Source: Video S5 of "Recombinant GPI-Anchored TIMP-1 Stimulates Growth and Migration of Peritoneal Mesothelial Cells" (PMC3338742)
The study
The authors add a glycosylphosphatidylinositol (GPI) anchor to human TIMP-1, an inhibitor of matrix metalloproteinases, so that the purified protein inserts into cell membranes. They test what it does to cultured primary mesothelial cells from human omentum.

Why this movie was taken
It is one of five movies of an in vitro wound assay (medium, vehicle, rhTIMP-1 14 ng/ml, TIMP-1-GPI 7 ng/ml and 14 ng/ml); this one is TIMP-1-GPI at 14 ng/ml. Cells were grown on both sides of an ibidi culture insert with a 500 µm wall; removing it leaves a cell-free gap. Single panel, greyscale transmitted light (looks like phase contrast), no fluorescent marker described. The two white lines lie along the gap edges in the first frame; the paper does not explain them. The printed clock runs from about 1 min to 23 h. The methods give both 7 and 10 min as the imaging interval. Scale bar 100 µm.

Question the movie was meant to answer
With this treatment, how do the cells beside the gap behave, and does the cell-free area change over about a day?

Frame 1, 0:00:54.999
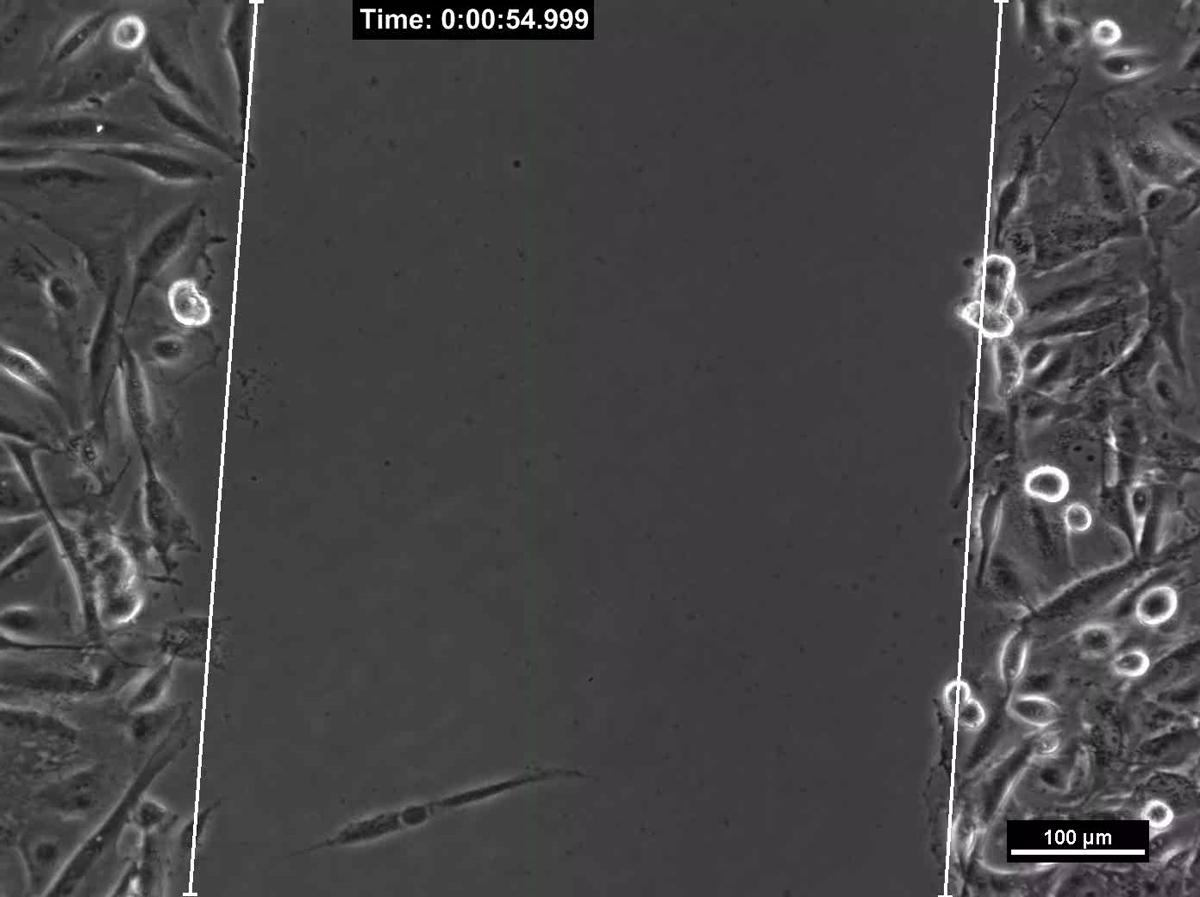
Mesothelial cells form the thin, slippery sheet that lines the peritoneum and omentum. When that sheet is breached, cells at the margin normally flatten, extend lamellipodia and crawl in, and from other work free-floating cells may also settle on the bare area (PMC5895720). Migration needs adhesion turnover and is often helped by matrix metalloproteinases, which cut matrix and shed surface proteins. TIMP-1 blocks most of these enzymes, though membrane-type 1 MMP only poorly (PMC6359047); the GPI anchor should hold it in the plasma membrane, where pericellular proteolysis happens. The experiment asks whether cells carrying it still close a gap. Lifting out an insert frees the edge without scraping, so the main stimulus is open space rather than crushed cells.

At about one minute, migration has barely begun: both fronts still follow the former wall, leaving a bare strip about 560 µm wide by the scale bar, slightly more than the nominal 500 µm, with only small processes crossing the lines. Many cells are spindle-shaped rather than cobblestone, suggesting a partly mesenchymal state, common in cultured mesothelium. The left population is looser, the right more crowded. Bright, rounded cells, mostly on the right, are weakly attached, dividing or dying; one frame cannot say which. A lone, bipolar cell already lies in the gap, so later cells there need not all come from the edges.

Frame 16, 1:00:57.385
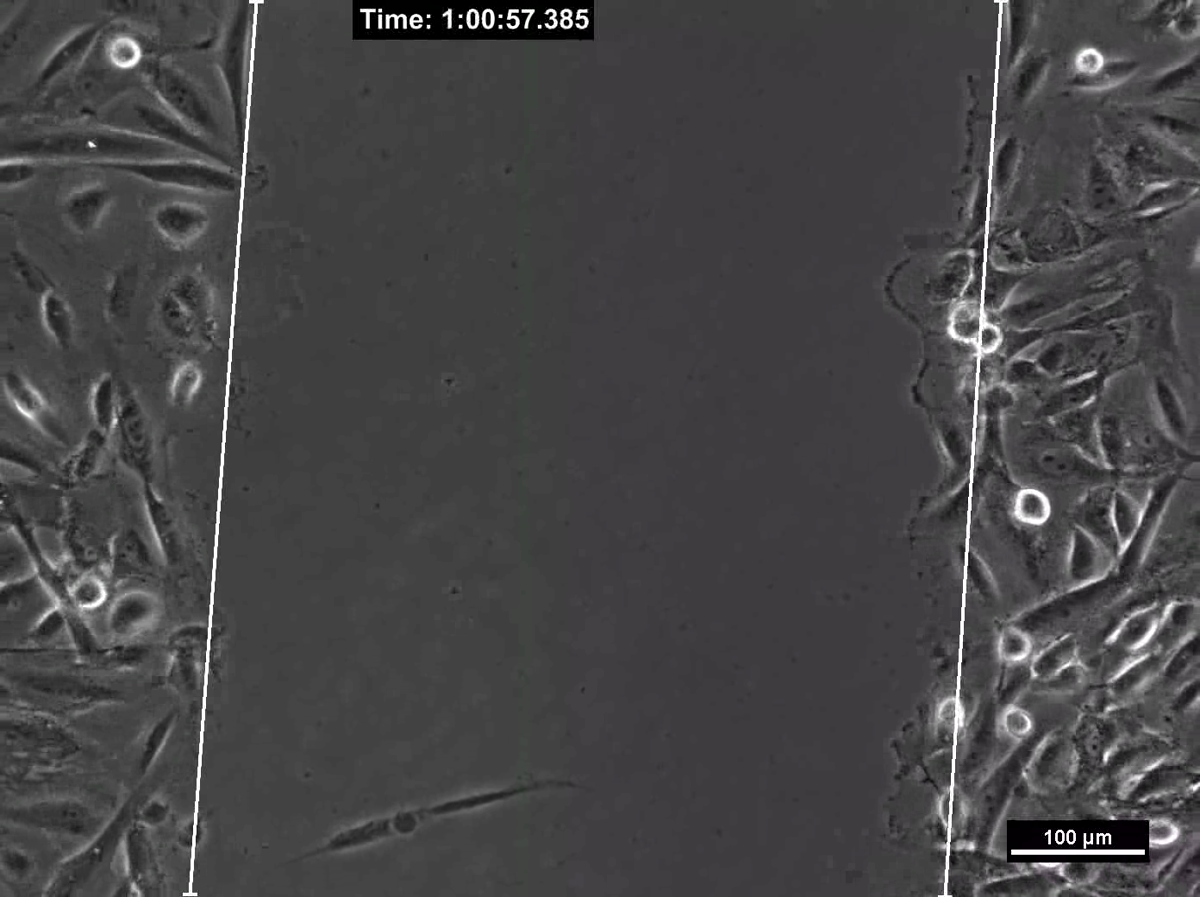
The marginal mesothelial cells have begun to respond to the open space, mainly by protruding rather than moving their bodies. Along the crowded right front, broad, thin lamellae with ruffled rims have advanced progressively, reaching about 60-70 µm past the former wall at most. Most cell bodies stay near the line, though a few have started across. The looser left front barely advances, apart from a very faint, flat lamella beside a newly spread cell. Probably Rac- and Arp2/3-driven actin assembly pushes these sheets forward while new adhesions hold them down. That step can begin with little pericellular proteolysis, so it does not show whether TIMP-1-GPI is inhibiting MMPs here.

Several rounded cells have flattened, including one near the left margin and one within the right sheet, so these were viable and were reattaching or finishing division; others stay round. The lone bipolar cell has hardly moved, perhaps because it has no neighbours to set a direction.

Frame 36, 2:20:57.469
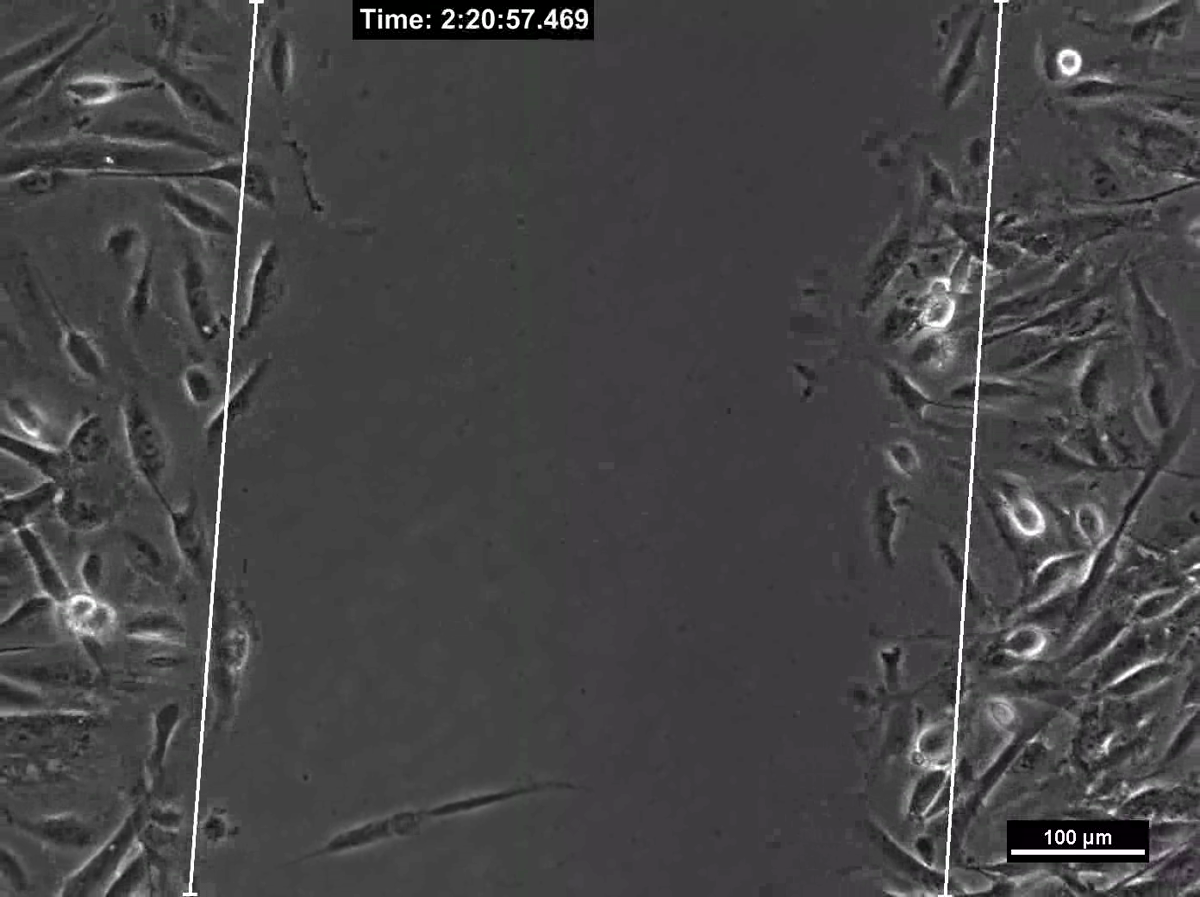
The marginal mesothelial cells have moved from protrusion to migration: their bodies now follow the lamellae into the bare strip. On the right, several lie 60-80 µm past the former wall, with a faint, thin lamella reaching perhaps 130 µm. The left front has joined in, but mostly remains within 20-30 µm of its line, with one lamella farther out. New adhesions probably give actomyosin the traction to pull the nucleus forward, while older rear adhesions release.

Several right-hand leaders look separated rather than forming a continuous sheet, fitting the spindle-shaped, partly mesenchymal phenotype, although very thin contacts could escape detection. Within the right sheet, a long process attached to a rounded cell thins, then disappears by about 2 h. The cell later elongates, so it is viable and probably respreading.

The lone bipolar cell remains almost stationary. TIMP-1-GPI has therefore not stopped edge migration so far, but this movie alone cannot show whether it changes the speed.

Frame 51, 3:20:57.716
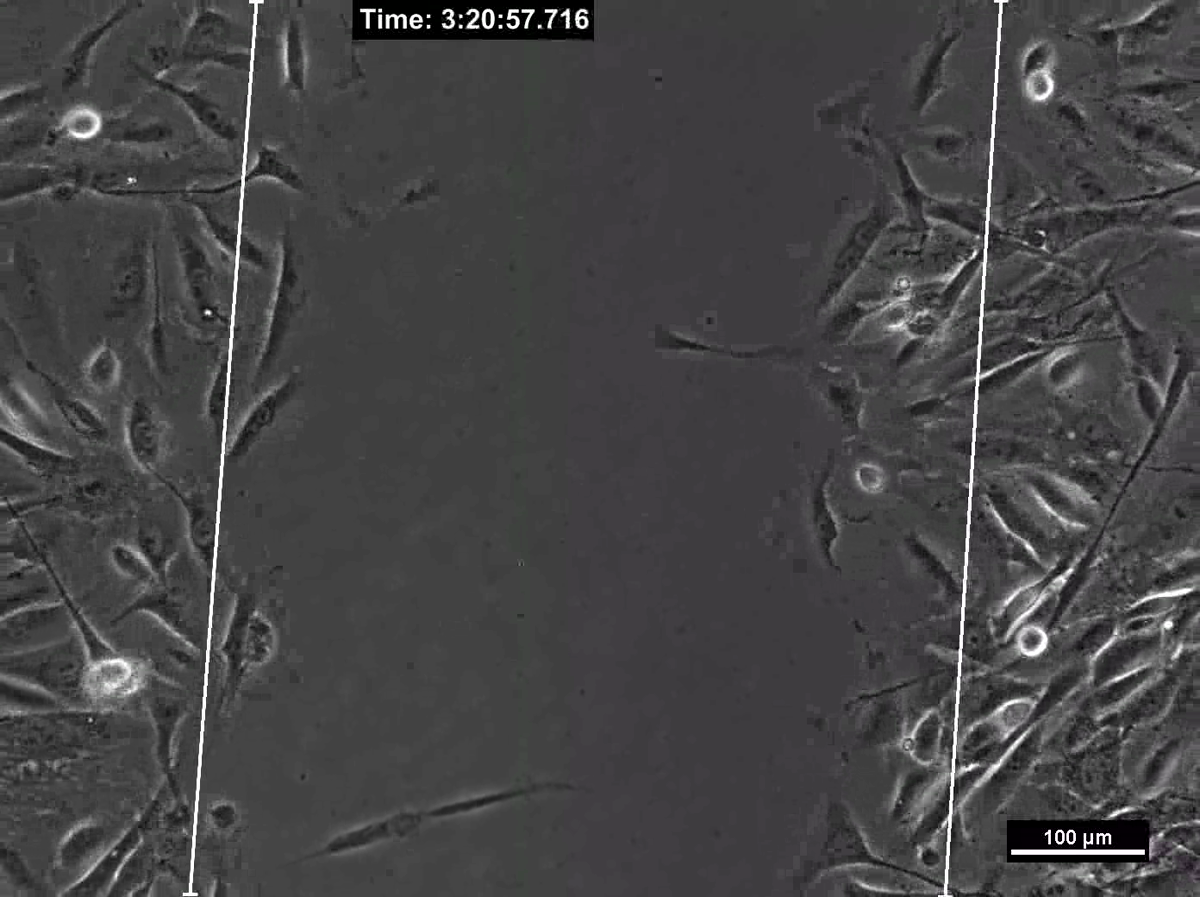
The mesothelial cells are now migrating from both margins, each largely on its own path. The thin lamella noted earlier ahead of the right front has become a slender process with a fan-shaped tip, now about 240 µm past the former wall after advancing roughly 100 µm this hour. Its tail runs back toward the front, so it may be a leading cell or a protrusion of one behind. The steady advance suggests one persistent, polarised leading edge. Nearby right-hand bodies reach about 100-110 µm, and left-hand bodies 30-40 µm, with one faint left lamella near 130 µm.

Behind the left margin, a rounded cell travels about 50 µm mostly parallel to the gap, its tail stretching and thinning, probably because old adhesions release slowly. Another rounds up within 20 minutes and stays round, suggesting mitosis or detachment; no division is seen. Several right-hand round cells have flattened.

The isolated bipolar cell is still stationary, so open space alone does not set every cell moving.

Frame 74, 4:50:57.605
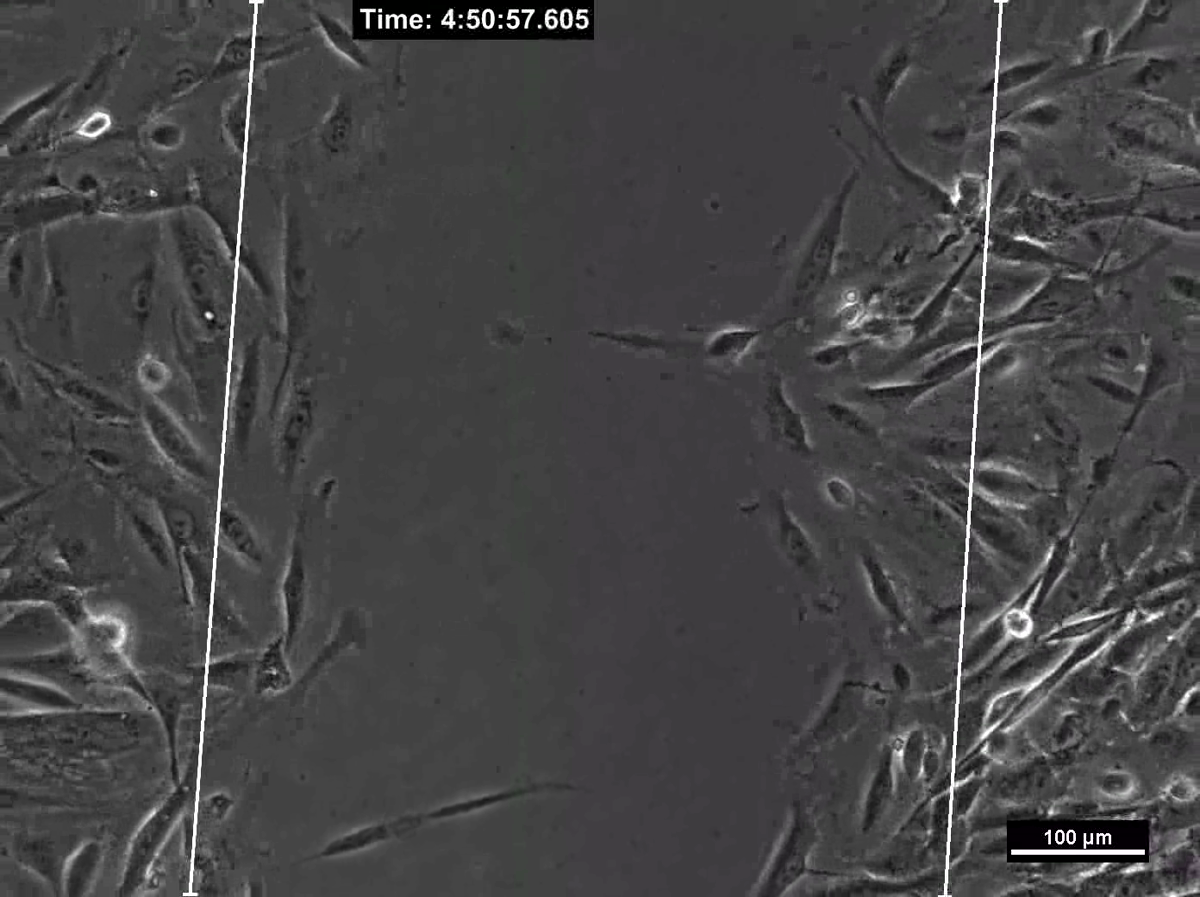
The right-hand leader is now pulling its body along behind its protrusion, which answers an earlier question: the long process belongs to a cell that was still at the front. Its body comes clear of its neighbours by about 3:50, then advances about 50 µm in an hour to roughly 180 µm past the former wall. From about 4:20 the process thins, leaving its fan-shaped tip as a faint patch, near 350 µm, that looks detached. Traction has probably drawn out the stalk faster than the tip could release; the tip may be severed or held by an invisible thread.

Other right-hand bodies reach about 120-145 µm. On the left, a marginal cell loses its long tail and moves about 40 µm, suggesting that rear adhesions still release with TIMP-1-GPI present. A new left lamella reaches about 105 µm, while the older faint one disappears after 4:30, so protrusion does not guarantee advance.

The lone bipolar cell stays put. Bodies on the two sides remain mostly about 350 µm apart.

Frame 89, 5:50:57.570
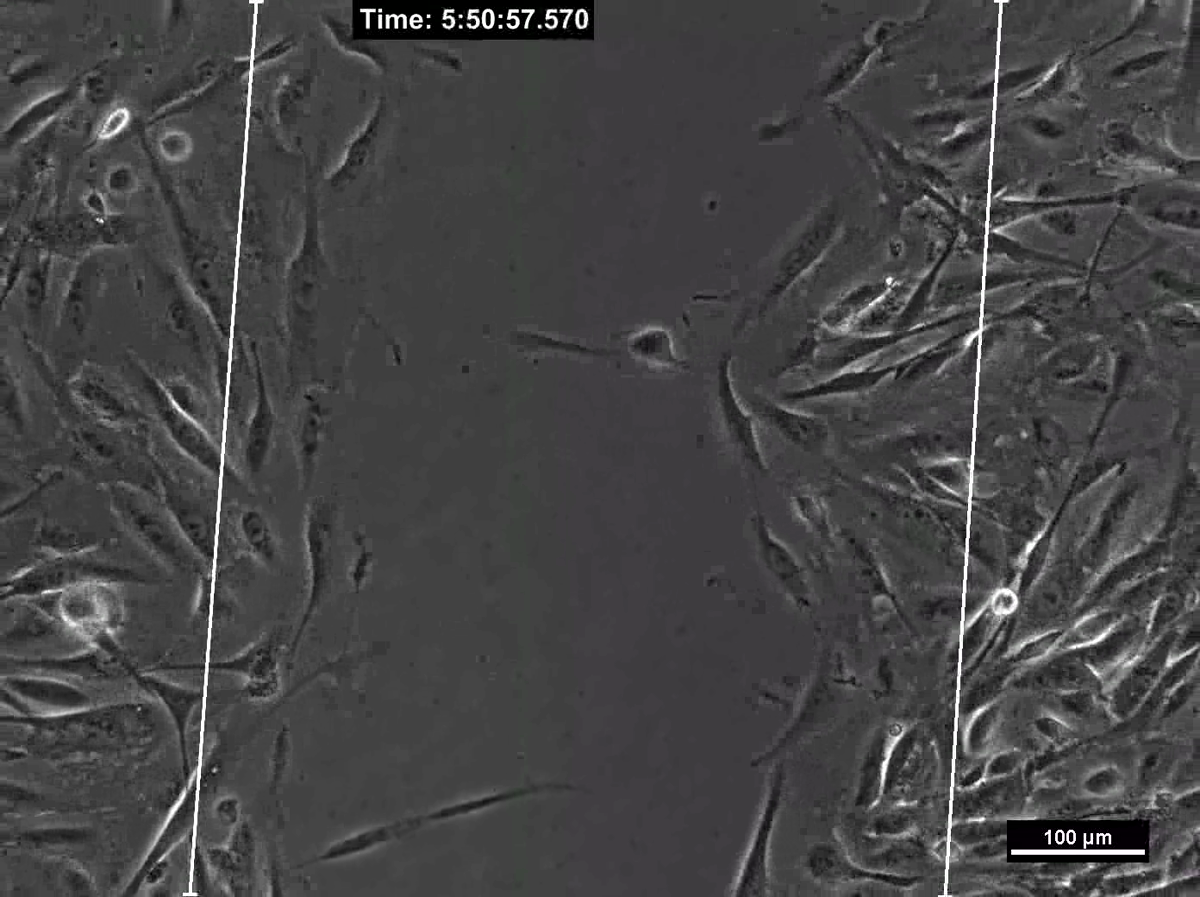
The leading mesothelial cell has broken away from the right front and now crosses the gap alone. Its tail releases between about 5:20 and 5:40, and its body has moved about 60 µm this hour, to roughly 240 µm past the former wall. Its process also re-extends to the patch at its far end, so that patch probably stayed joined by a thread too thin to see. The body is now shorter and rounder, probably because elastic recoil and actomyosin contraction follow rear release.

A neighbour below it advances about 35 µm, to roughly 175 µm, while left-hand bodies reach about 60-85 µm and their faint lamellae about 125 µm. Behind the left margin, a long, broad cell stretched toward the gap lets go at that end between 5:30 and 5:40 and recoils by about 50 µm, and a slender cell then lies slanted across the place it left, so cells behind the edge also carry tension and change their hold.

One right-hand rounded cell flattens; the lone bipolar cell still stays put. Adhesion turnover therefore continues under TIMP-1-GPI, although MMP activity itself is not visible.

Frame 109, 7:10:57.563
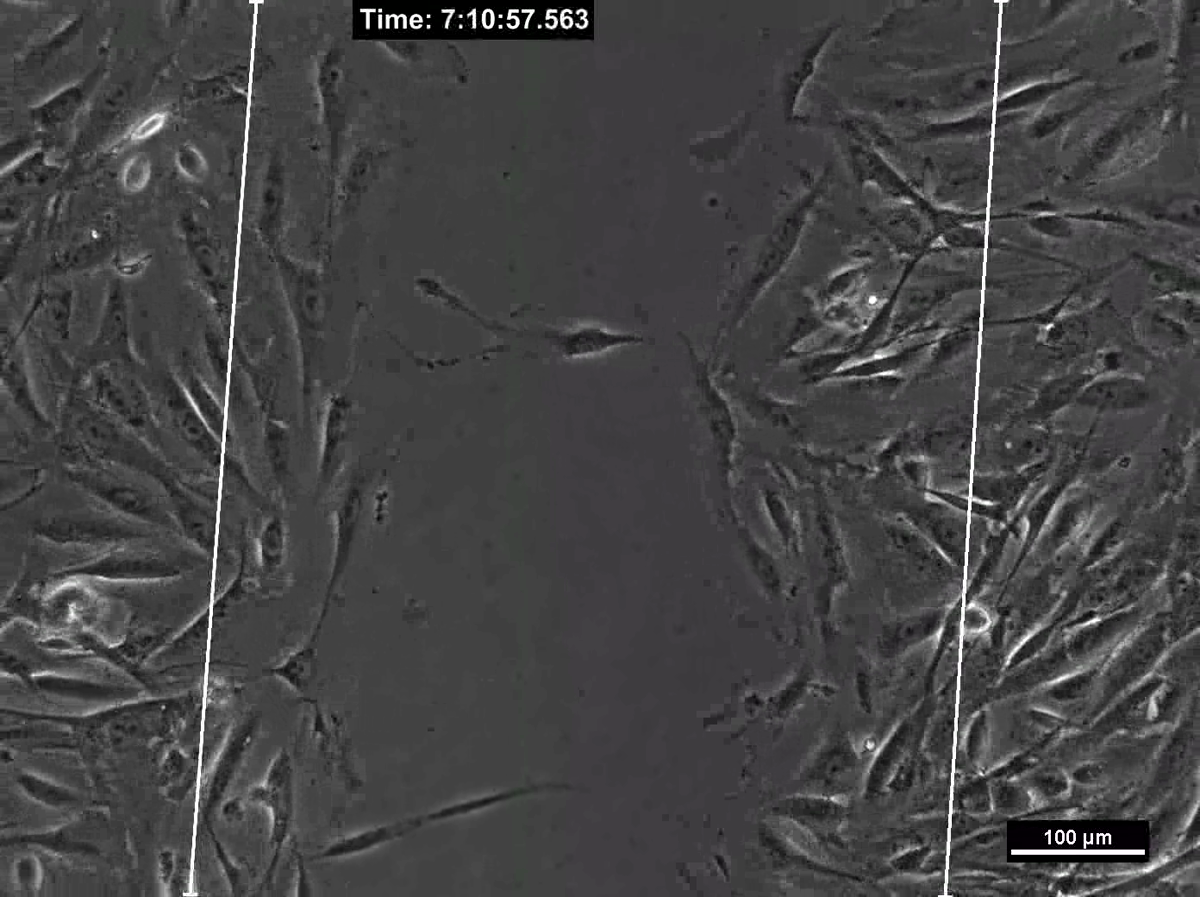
The detached leader mesothelial cell keeps crossing but more slowly, perhaps while it settles between competing leading edges. Its body advances about 45 µm in 80 minutes, to roughly 280 µm past its former wall, and lengthens from rounded back to a spindle by about 6:20, so the recoil after tail release was temporary. The fan at its front narrows after 6:20 and, by about 7:00, a main process with a compact tip and a thin, beaded strand diverge. The strand may be a second protrusion or the retracting edge of a thin lamella. The main tip is about 70 µm from the left-hand bodies, without visible contact.

The other cells advance less: right-hand leaders reach about 185 µm and left-hand leaders 80-95 µm, leaving roughly 270-300 µm between bodies. At the lower right, one cell stretches across the former wall line with a long tail, suggesting slow rear release.

Three rounded cells behind the left margin stay round, and the lone bipolar cell stays put. Single-cell migration thus continues with TIMP-1-GPI, and cells or their lamellae now show over nearly half of the strip, more of it on the right than on the left.

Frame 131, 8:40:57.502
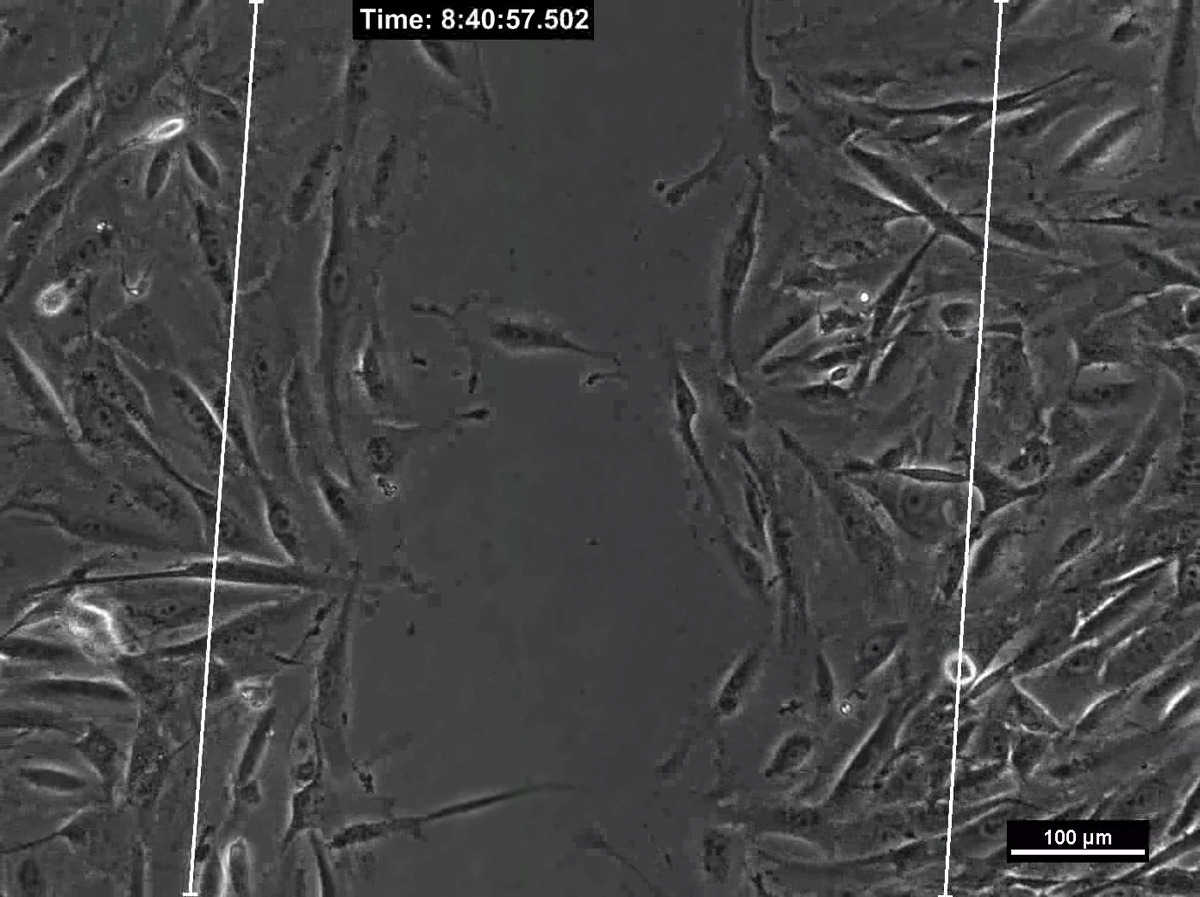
The lone leader mesothelial cell is stalling as it nears the opposite front, probably because competing protrusions no longer hold one direction. Its body advances about 45 µm, mostly before 7:50, to roughly 325 µm past its former wall. Its main process pulls back by about 7:40, leaving short, branched protrusions, and a rear tail re-forms. A left-hand cell now extends a process to within about 25 µm of one branch, but no contact is visible, so contact inhibition is not yet shown.

Right-hand leaders reach about 205 µm and left-hand bodies 105-120 µm, leaving roughly 230-290 µm between bodies. A cell from behind the left margin also stretches into the gap, so recruitment extends beyond the first row.

The long process crossing the right wall line breaks or releases between 7:50 and 8:10, and its upper part shortens, suggesting it was under tension. Behind the left margin, two of the three rounded cells flatten into spindles, so they were viable. The bipolar cell stays put. The two margins therefore go on closing the gap at least as fast as before, although its most advanced cell has stopped: the part of the strip without visible cells falls from about half to about two fifths.

